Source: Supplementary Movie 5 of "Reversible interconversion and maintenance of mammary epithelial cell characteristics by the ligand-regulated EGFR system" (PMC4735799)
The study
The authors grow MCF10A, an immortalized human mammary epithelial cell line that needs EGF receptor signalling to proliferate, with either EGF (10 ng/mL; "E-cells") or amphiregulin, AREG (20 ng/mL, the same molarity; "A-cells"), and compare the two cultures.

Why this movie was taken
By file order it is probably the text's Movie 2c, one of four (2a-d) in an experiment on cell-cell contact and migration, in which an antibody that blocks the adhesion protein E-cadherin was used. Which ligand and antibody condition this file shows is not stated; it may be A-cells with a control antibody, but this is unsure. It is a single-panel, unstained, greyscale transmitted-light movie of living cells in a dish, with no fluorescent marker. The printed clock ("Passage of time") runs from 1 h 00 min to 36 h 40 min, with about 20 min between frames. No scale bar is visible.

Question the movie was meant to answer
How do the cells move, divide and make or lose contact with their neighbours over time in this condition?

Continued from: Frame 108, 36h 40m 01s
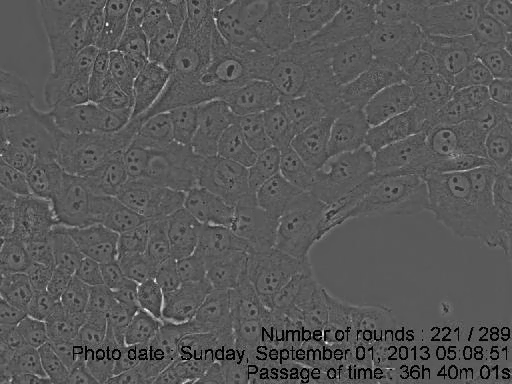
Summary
MCF10A cells build an epithelium here by balancing protrusion, adhesion and contraction while they proliferate. EGF receptor signalling is known to support division and crawling; cadherin-linked actomyosin probably holds neighbours together, though no molecule is labelled.

At 1 h single cells and small islands sit on mostly bare substrate. Islands first grow by capture (1 h 20 to 3 h), when crawling cells touch and widen their contacts. Division is clear by 4 h 40, when an isolated cell has rounded and split, and soon occurs within islands. Dividing cells round up and reflatten, usually within an hour, without breaking up the group. Lamellae and new daughters then merge islands: left-edge and captured-cell groups by 14 h 40, the lower-left group by 19 h 40, the upper group by about 21 h, the lower island by 26 h 20 and the ring-bearing island by 31 h 40. Many sudden edge contractions from 24 h 40 on are mitoses, and the gaps they open soon close. By 36 h 40 one sheet surrounds a bare bay, densest at lower left, with cells still apparently entering mitosis.

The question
The movie answers this partly. It shows clearly that cells crawl mainly as cohesive groups led by free-edge lamellae, rearrange without scattering, divide in place and keep most contacts. Capture is clearest from 1 h to 3 h, division at 4 h 40 and 5 h, and merging from 14 h 40 to 31 h 40. Contact loss is local and brief: a slit open from 24 h 40 to 25 h 20 closes by 25 h 40, the lower-island contact reopens at 27 h 20 to 28 h and again at 33 h 20 to 34 h, and each time spreading covers the gap within about an hour.

It cannot by itself show whether E-cadherin causes this cohesion. The paper's other films help, though their files do not name conditions. The three that share this clock show more separate, rounded or long-tailed cells, and in the earlier pair one film shows scattering cells and the other compact islands like these. The supplement's own counting example has A-cells far more clustered than E-cells (216 nuclei in 87 clusters, against 241 in 205). Amphiregulin with a control antibody therefore fits best, but remains an inference. E-cadherin need not act alone: MCF10A cells lacking it keep a cobblestone form with gaps (PMC4131020). Cells entering from outside the field also prevent an exact division rate.

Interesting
1. Neighbour-assisted spreading. The roundest cell stayed poorly spread for about eight hours, began to protrude at 9 h and flattened soon after touching an island at 10 h. Contact may stabilise weak adhesion; my confidence is low, because this is one case, spreading began just before contact, and two nuclei later lay at its site, so it may have been two cells. Test: bring single cells to islands with and without E-cadherin blocking, while imaging paxillin.

2. Mitosis as a mechanical load. Gaps open beside cells with chromosome bars at 24 h 40 and 35 h 40, and beside two adjacent divisions at 27 h 20 to 28 h, then close as daughters spread. Mitotic tension may briefly strain junctions that spreading then repairs. I am fairly sure of the timing, less of the cause; the 33 h 20 opening has no clearly visible division. Test: label histone, E-cadherin and myosin, add traction microscopy, and compare cells arrested before mitosis.

3. A possible cell-in-cell event. A ring appears at 6 h 40 around a spot where a nucleus with a nucleolus had just lain, shrinks, and is gone by about 20 h, lying between two nuclei of what seems to be one large cell. In other epithelial cells, dividing cells can enter neighbours by entosis, the inner corpse shrinks, and hosts are more often multinucleate (PMC5505699). A vacuole or overlapping cells remain possible; confidence is low to moderate. Test: mix two membrane labels, image in three dimensions, and inhibit ROCK.

